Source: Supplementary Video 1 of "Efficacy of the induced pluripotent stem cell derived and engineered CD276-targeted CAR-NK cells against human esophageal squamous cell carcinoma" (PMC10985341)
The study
The authors make natural killer (NK) cells from human induced pluripotent stem cells engineered to carry a chimeric antigen receptor (CAR) against the surface protein CD276, and test them on patient-specific organoids (PSOs), primary ESCC cells, a cell line and mouse xenografts.

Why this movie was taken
It shows the experimental group, a CD276-expressing ESCC PSO co-cultured with CD276-targeted CAR-NK cells. PSOs are small pieces of surgically removed tumour attached to GelMA gel in 96-well plates; suspended CAR-NK cells are added to the medium. Single panel, colour light-microscope view, apparently transmitted light; no fluorescent marker is described. Printed 10X, scale bar 200 µm. Nothing in the field is labelled. The text describes a 12-second video of consecutive photos over 41.5 hours, but the clocks on the supplied first and last frames read 2021/3/1 10:15:46 and 10:05:45, so frame interval, order and elapsed time are uncertain.

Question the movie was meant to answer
How do the added cells and the tumour organoid behave during co-culture, and does either change in position, number or appearance?

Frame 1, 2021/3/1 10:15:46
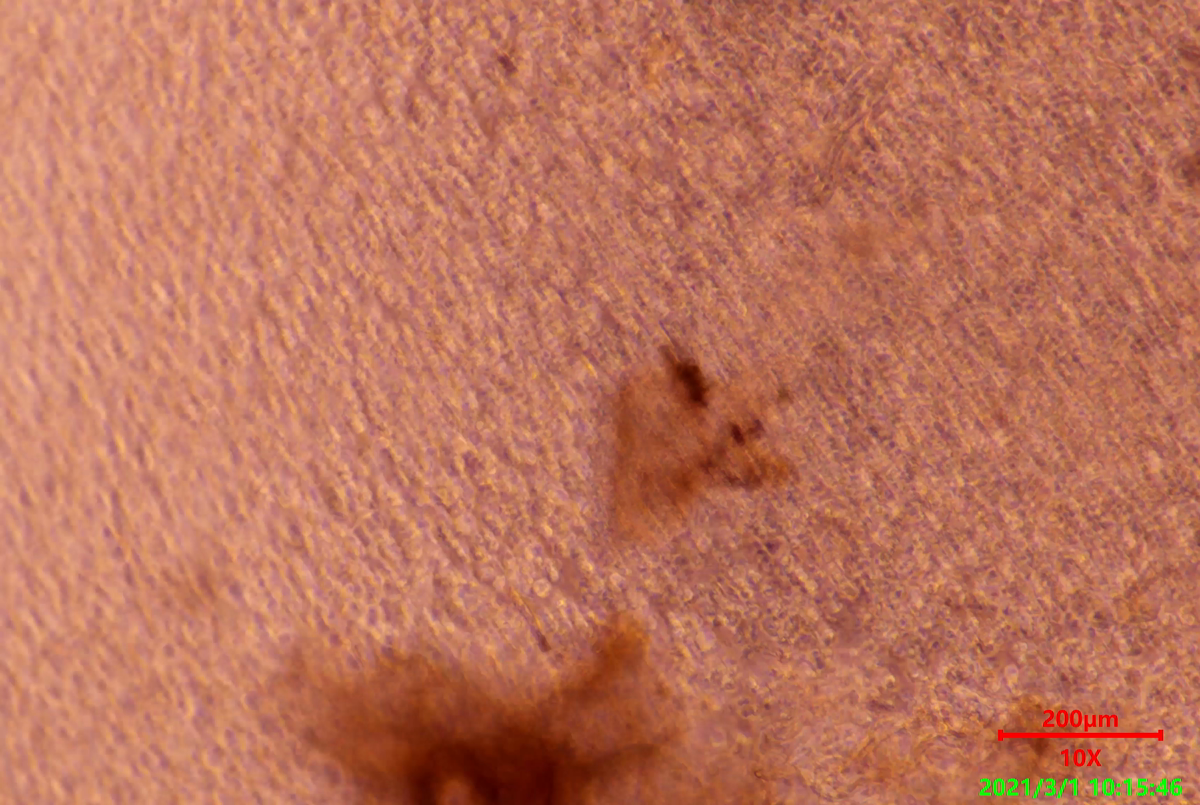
This co-culture sets human NK cells made from iPSCs against a piece of a patient's oesophageal squamous carcinoma held on GelMA gel. The organoid keeps tumour cells in tissue-like packing, so a killer cell must reach it, adhere and work inward. In other systems, a CAR that binds its antigen, here CD276, clusters at the contact and triggers the NK cell to release perforin and granzymes, and the target dies over minutes to hours. The experiment asks whether the added cells gather on the tumour and whether it then loosens, shrinks or breaks up.

In this frame the tumour tissue appears as compact material: the dense mass at the field's edge, roughly 500 µm across, and a smaller fragment about 200 µm wide are probably organoid pieces, thick enough to absorb most of the light. A crowded carpet of cell-sized bodies surrounds both. Their shared diagonal stretch runs through the fragment as well, so it is probably motion blur and says nothing about cell shape or stromal outgrowth. The cells could be CAR-NK cells, shed tumour cells or both. One frame cannot show whether this crowding is a starting or a late state, and neither CAR engagement nor killing can be read from it.

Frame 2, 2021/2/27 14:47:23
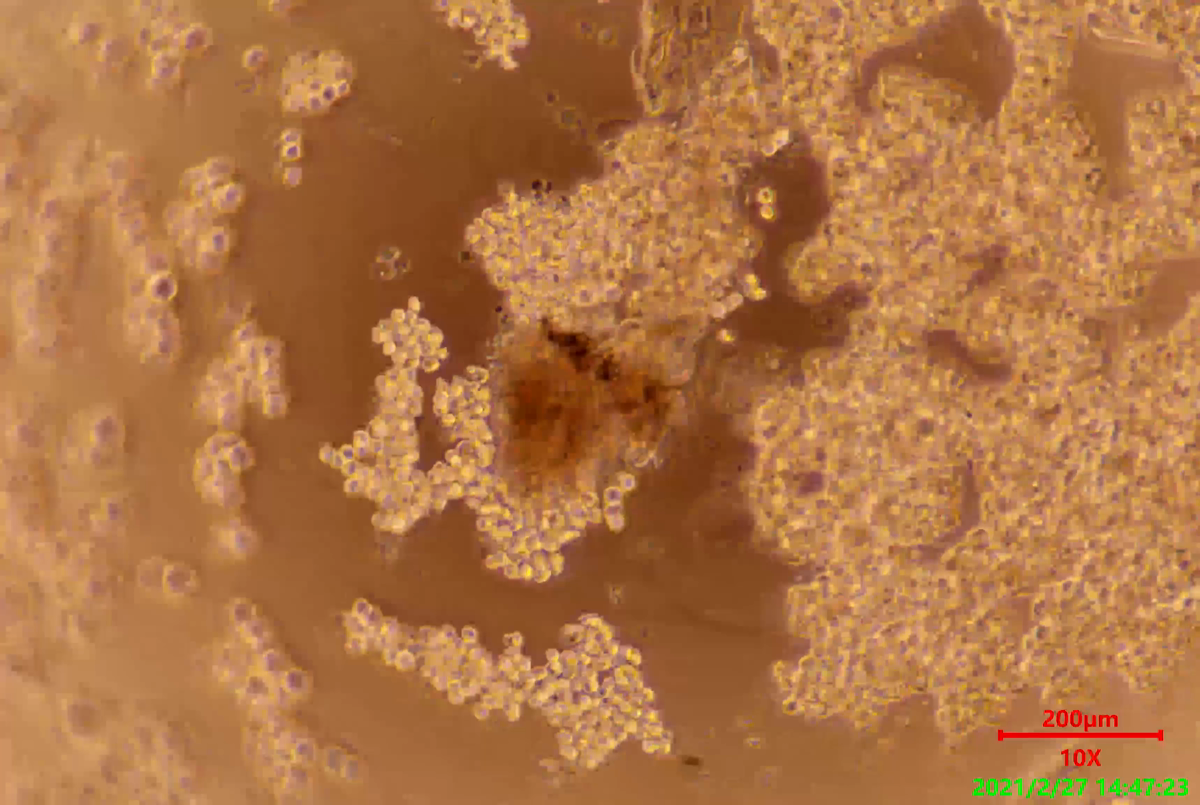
By the printed clock this state comes about 43 hours before the previous frame, so it is nearer the start of the co-culture and the carpet came later. Here the co-culture holds rounded, refractile cells, roughly 15-20 µm across, that stick together in strings and islands and in a broad sheet with gaps. Several islands abut a compact tissue fragment about 200 µm wide, probably tumour organoid, whose dense core is still intact.

The rounded cells are probably the added CAR-NK cells: NK cells grow in suspension and often clump, and β2 integrins such as LFA-1 commonly mediate adhesion between leukocytes (PMC10886500). Shed tumour cells could look similar, however. Contact with the fragment is what CAR-CD276 binding would need, but many islands lie away from it, so settling and mutual adhesion could explain the pattern. If the two frames show the same field, the open ground later filled through proliferation, spreading or resettling; a changed field or focus could also explain it. Killing is not shown.

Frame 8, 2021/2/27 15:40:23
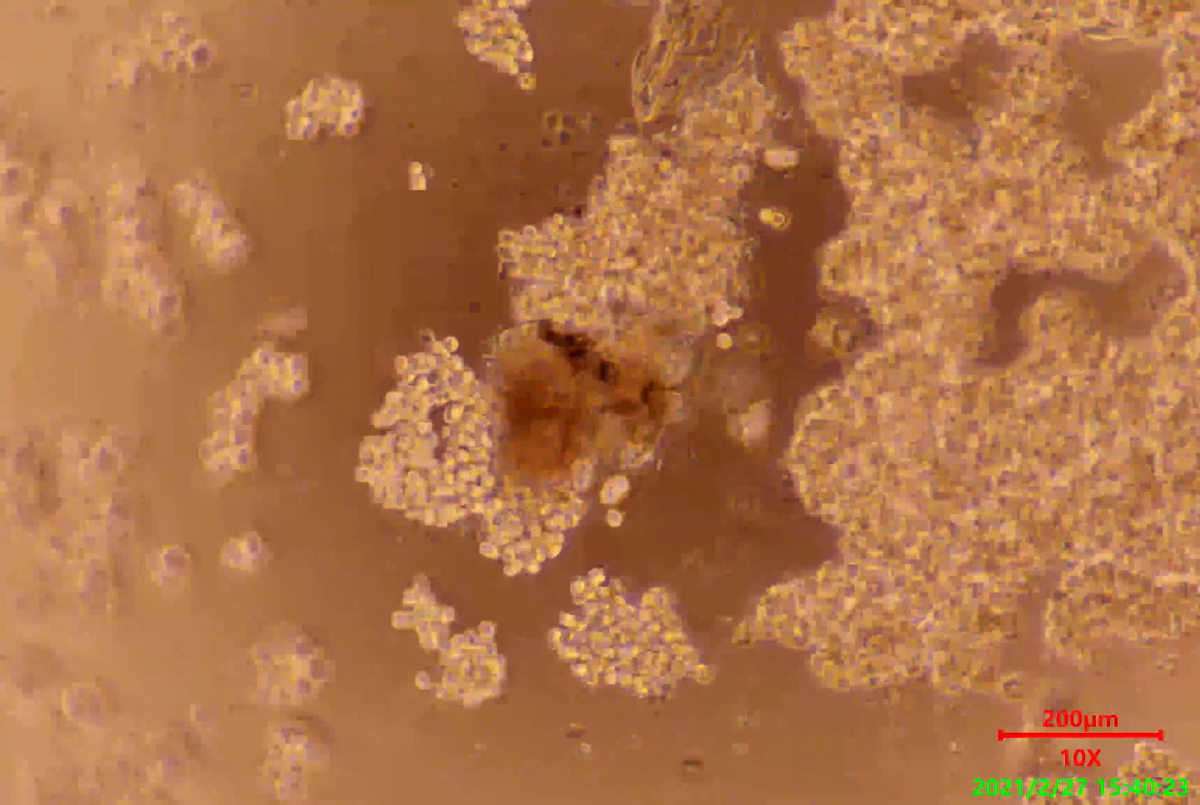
The rounded cells are actively regrouping, breaking and remaking contacts within 53 minutes. Below the tumour fragment, a long string of them snaps in two within about ten minutes, and each piece draws up into a compact island. Beside the fragment, the looped island closes most of its central hole and packs against the tissue. The mass above it loses its bridge to the broad sheet, whose own gaps widen and change shape. A small island docks on the sheet's near edge and becomes a pointed tip.

The fragment and a small speck near the field's edge stay put, so stage drift does not explain this. Cell crawling with mutual adhesion, probably through integrins such as LFA-1 binding ICAM-1, would round up clusters this way. Fluid motion probably helps: the island that docks seems to travel about 200 µm between two images nine minutes apart, which is fast for crawling. Movement alone therefore does not identify the cells as NK cells.

Clusters far from the tumour also compact, so CAR-CD276 binding is not needed to explain the packing. The fragment's core and outline are essentially unchanged, so no tumour breakdown is visible yet.

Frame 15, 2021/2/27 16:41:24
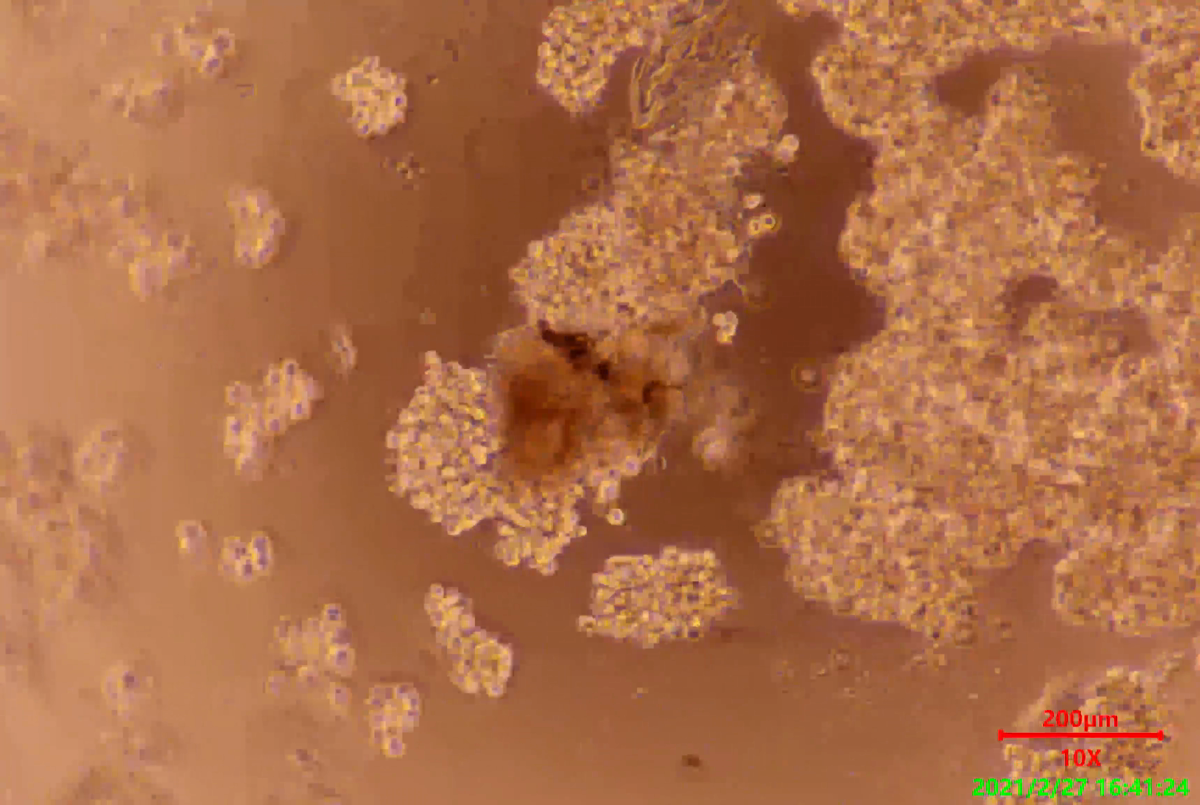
The cell clusters keep tightening as if they had surface tension, shedding ragged edges for smoother, rounder outlines. Over this hour the island beside the tumour fragment closes its remaining hole and draws in its outer margin while holding contact with the tissue. The triangular island below becomes a compact oblong. The broad sheet pulls its pointed tip into a blunt lobe and shrinks one internal gap to a small hole, while another gap higher up opens. Mutual adhesion plus cortical actomyosin tension would probably do this by maximising cell-cell contact.

Several islands and the sheet's near edge also shift roughly 30-60 µm in the same direction, while the fragment stays put. Slow fluid flow probably contributes.

The sheet's edge moves away from the tumour, so general homing is not evident. The fragment's core remains intact, and neither CAR engagement nor killing is shown.

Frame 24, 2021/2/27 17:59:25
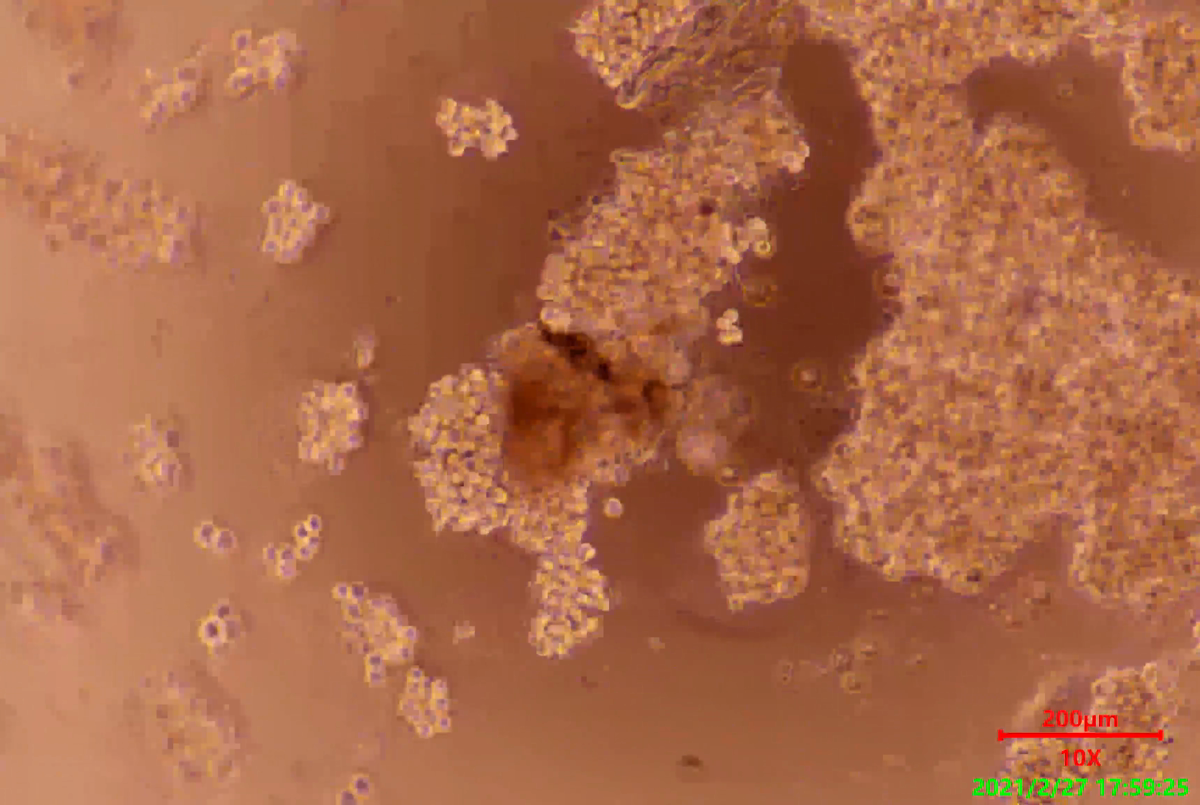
The cell islands are being carried and merged: a free island below the tumour fragment travels about 130 µm, touches the cells already packed against the tissue, and stays joined as a short column. Its cells probably stick on contact through integrins. So the tumour-associated cluster grows by capturing a whole island, and the new cells touch their neighbours rather than the tumour core.

The oblong island turns its long axis by nearly a right angle while moving about 140 µm, past the fragment and toward the sheet. Many other islands shift the same way by different amounts, whereas the fragment and some single cells beside it stay put. This fits slow flow moving loosely held clusters past anchored ones, although collective crawling could contribute.

The sheet still behaves cohesively, sealing its small inner hole and smoothing its margin while an upper gap opens wider. The joining alone does not show CAR-guided homing, and the fragment's unchanged core gives no sign of killing.

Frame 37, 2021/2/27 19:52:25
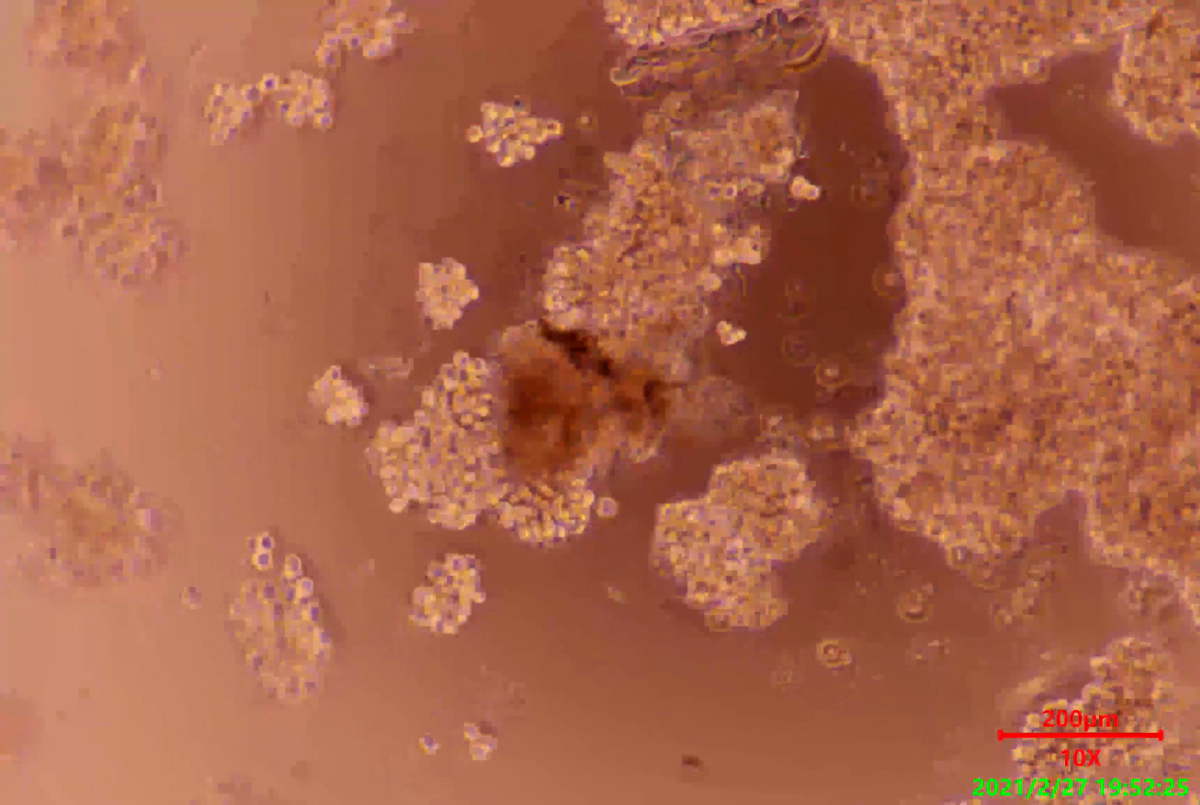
The tumour-associated cluster is trading whole islands with its surroundings, gaining cells on one side and losing them on the other. A free island about 100 µm long reaches the cells packed beside the fragment, merges, and loses its separate outline. Meanwhile the column joined earlier swings toward the sheet, pinches at its neck, detaches and fuses with the oblong island. A smaller island then docks there, and all three compact into one lobed mass, probably by integrin adhesion and cortical tension.

The column's capture by the tumour-associated cluster was therefore not lasting. Gain on the side facing the oncoming islands and loss on the other fits slow flow: the smaller island travels about 250 µm before it docks, while the fragment stays put. Yet cells against the tumour hold, so their attachment is stronger there; CAR-CD276 binding or gel adhesion could explain it.

The sheet's edge retreats another 40-50 µm or so from the fragment, again arguing against general homing. The fragment's core keeps its shape, so killing is still not evident.

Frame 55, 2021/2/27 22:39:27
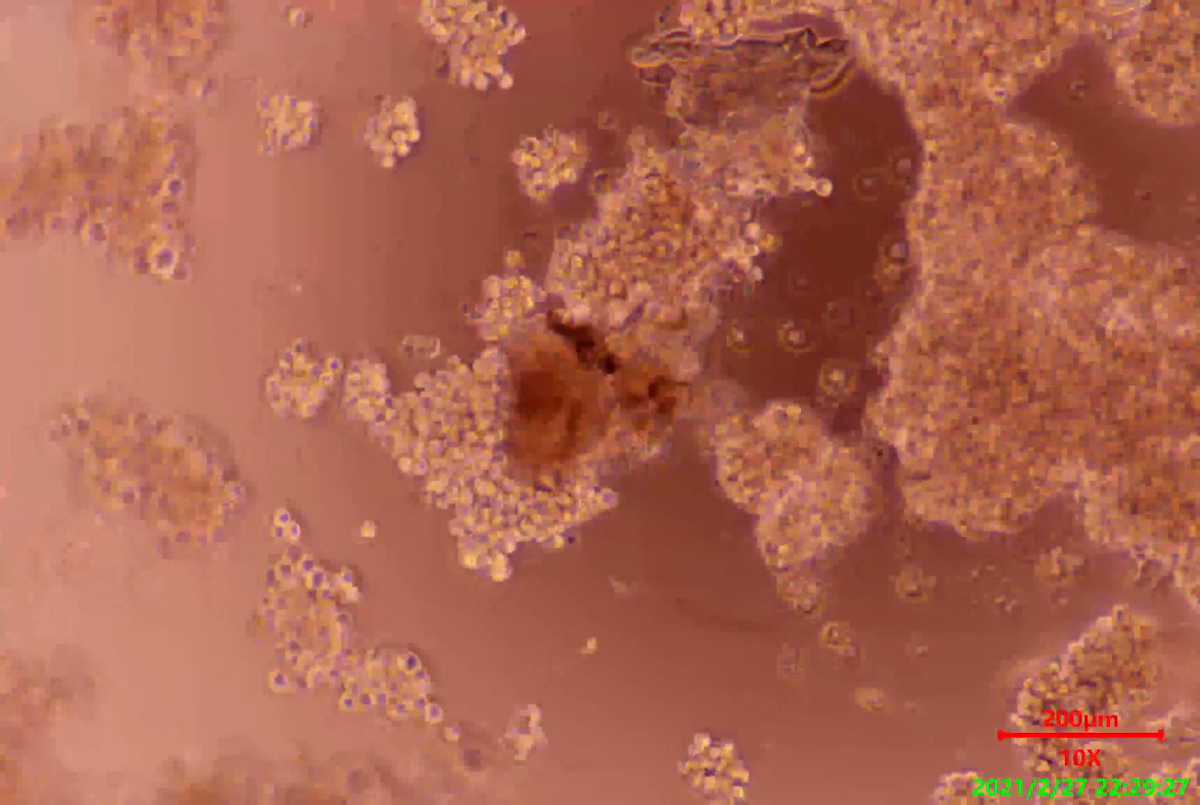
The cells anchored to the tumour fragment now act as a trap, taking in whole islands faster than they lose any. Within about the first 50 minutes, the small island on the fragment's near side and the one below it both dock and then lose their outlines. Over the next two hours the enlarged cluster pulls its ragged prongs into a broad triangle against the tissue. A third island bridges to the cluster by a thin strand, then settles in the notch between the fragment and the mass above. Docking probably needs only integrin contact, whereas the slower smoothing needs cell rearrangement.

Distant islands also move toward the sheet, and the lobed mass turns and shifts about 90 µm the same way, into the gap between fragment and sheet. Flow delivery plus adhesion therefore still explains the gain without CAR-guided homing.

The sheet's steady retreat has largely stopped. The fragment's core is unchanged despite hours of contact, so no breakdown is visible.

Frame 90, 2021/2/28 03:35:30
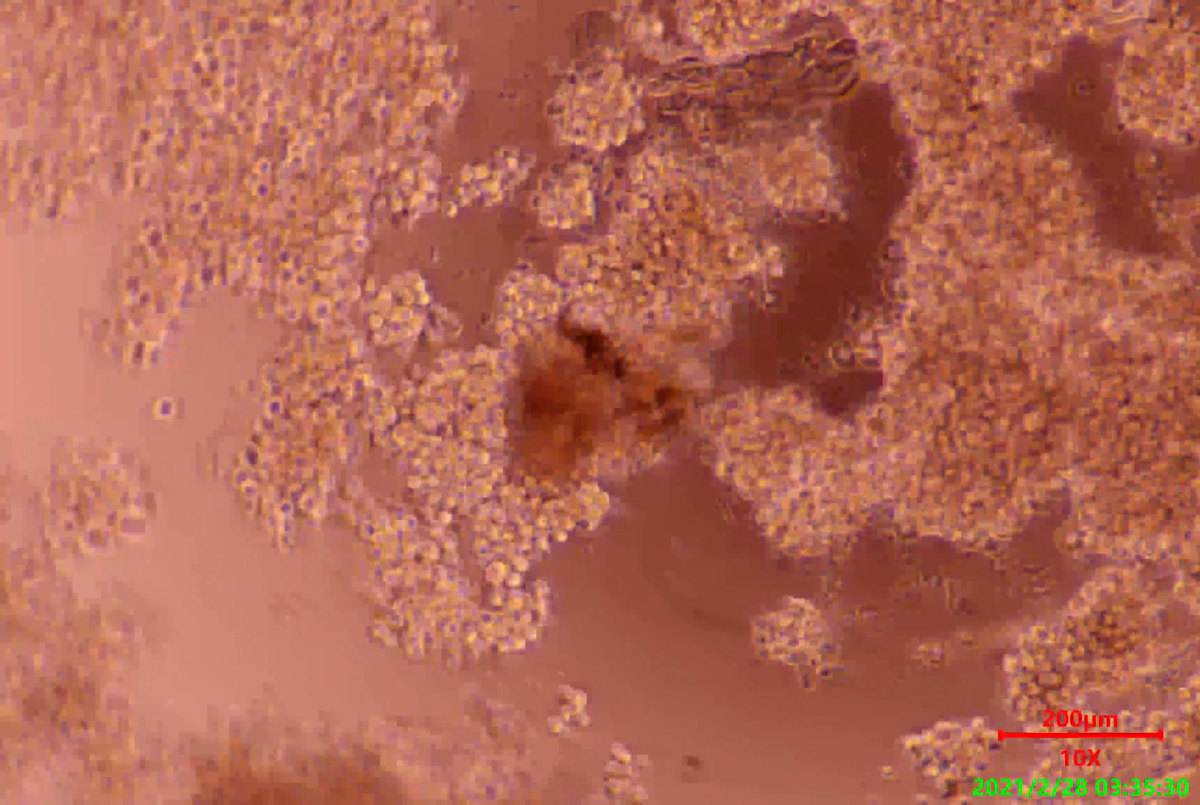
A second, much larger wave of cells is now joining the tumour-associated cluster, while a second, larger tissue mass begins to move into the field. Over about five hours, an oval mass and the islands below it travel roughly 150-180 µm toward the fragment and pack against its cluster. A broad sheet advances behind them, its front covering most ground in the last hour and a half. Cells that were blurred sharpen as they arrive, so they probably descend to this focal plane, perhaps down a sloping gel, carried by flow or gravity. Arrival at this speed makes proliferation unnecessary to explain the crowding.

The incoming mass, at first only blurred shadows at the field's edge below the fragment, becomes a dark patch there about 150 µm wide. Its density resembles the fragment's, so it is probably another organoid piece out of focus. Its gel, or the whole layer, may be shifting.

On the other side, the lobed mass fuses with the far sheet, probably by integrin adhesion, sealing a small pocket between them. The island at the cluster's outer tip swings round on a thinning strand instead, so attachment to neighbours remains reversible.

The fragment's dense core persists with little change. Accumulation shows access to the tumour, but neither CAR-guided homing nor killing.

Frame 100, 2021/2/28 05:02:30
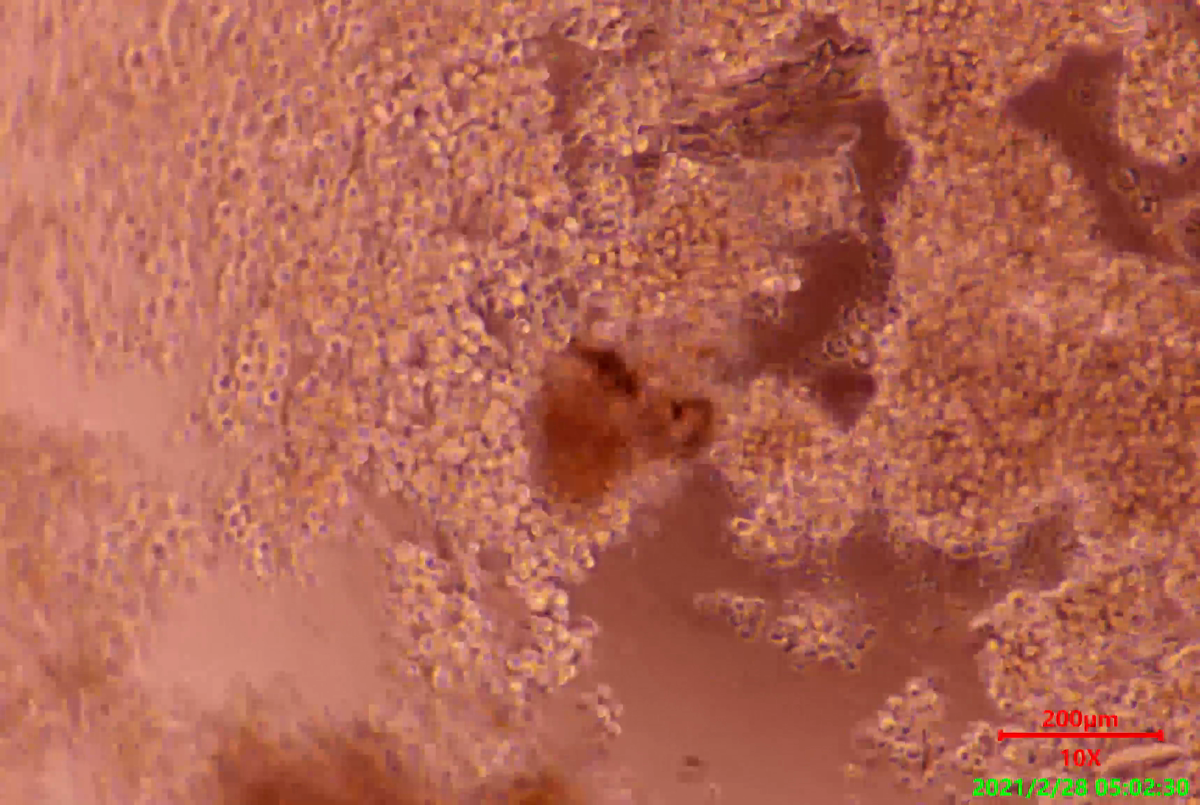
The advancing cells now join the tumour-associated cells into one continuous layer, and the tumour fragment begins to move with it. In under an hour, the broad sheet closes the open channel beside the mass above the fragment; separate islands there then lose their rounded outlines. Crowding and integrin adhesion probably turn these clusters into a packed layer.

The fragment shifts about 35 µm, faster in the second half, and the cells packed beside it move about 40 µm the same way. A small speck near the field's edge and the far sheet's gap stay fixed, which argues against stage drift. The fragment is therefore no firm anchor: the crowding cells may push or drag it, or the gel beneath both may give way.

The second tissue mass moves too, pushing its upper edge about 45 µm further into the field and showing two blurred lobes about 430 µm across in all. It and the fragment approach each other, so more than one-way arrival of cells is at work.

The fragment's side lobe opens into a loop around a paler centre, and its core looks narrower. Turning, compression or a focus change could do this as readily as tissue loss. The dense core persists, so the changed shape does not establish killing.

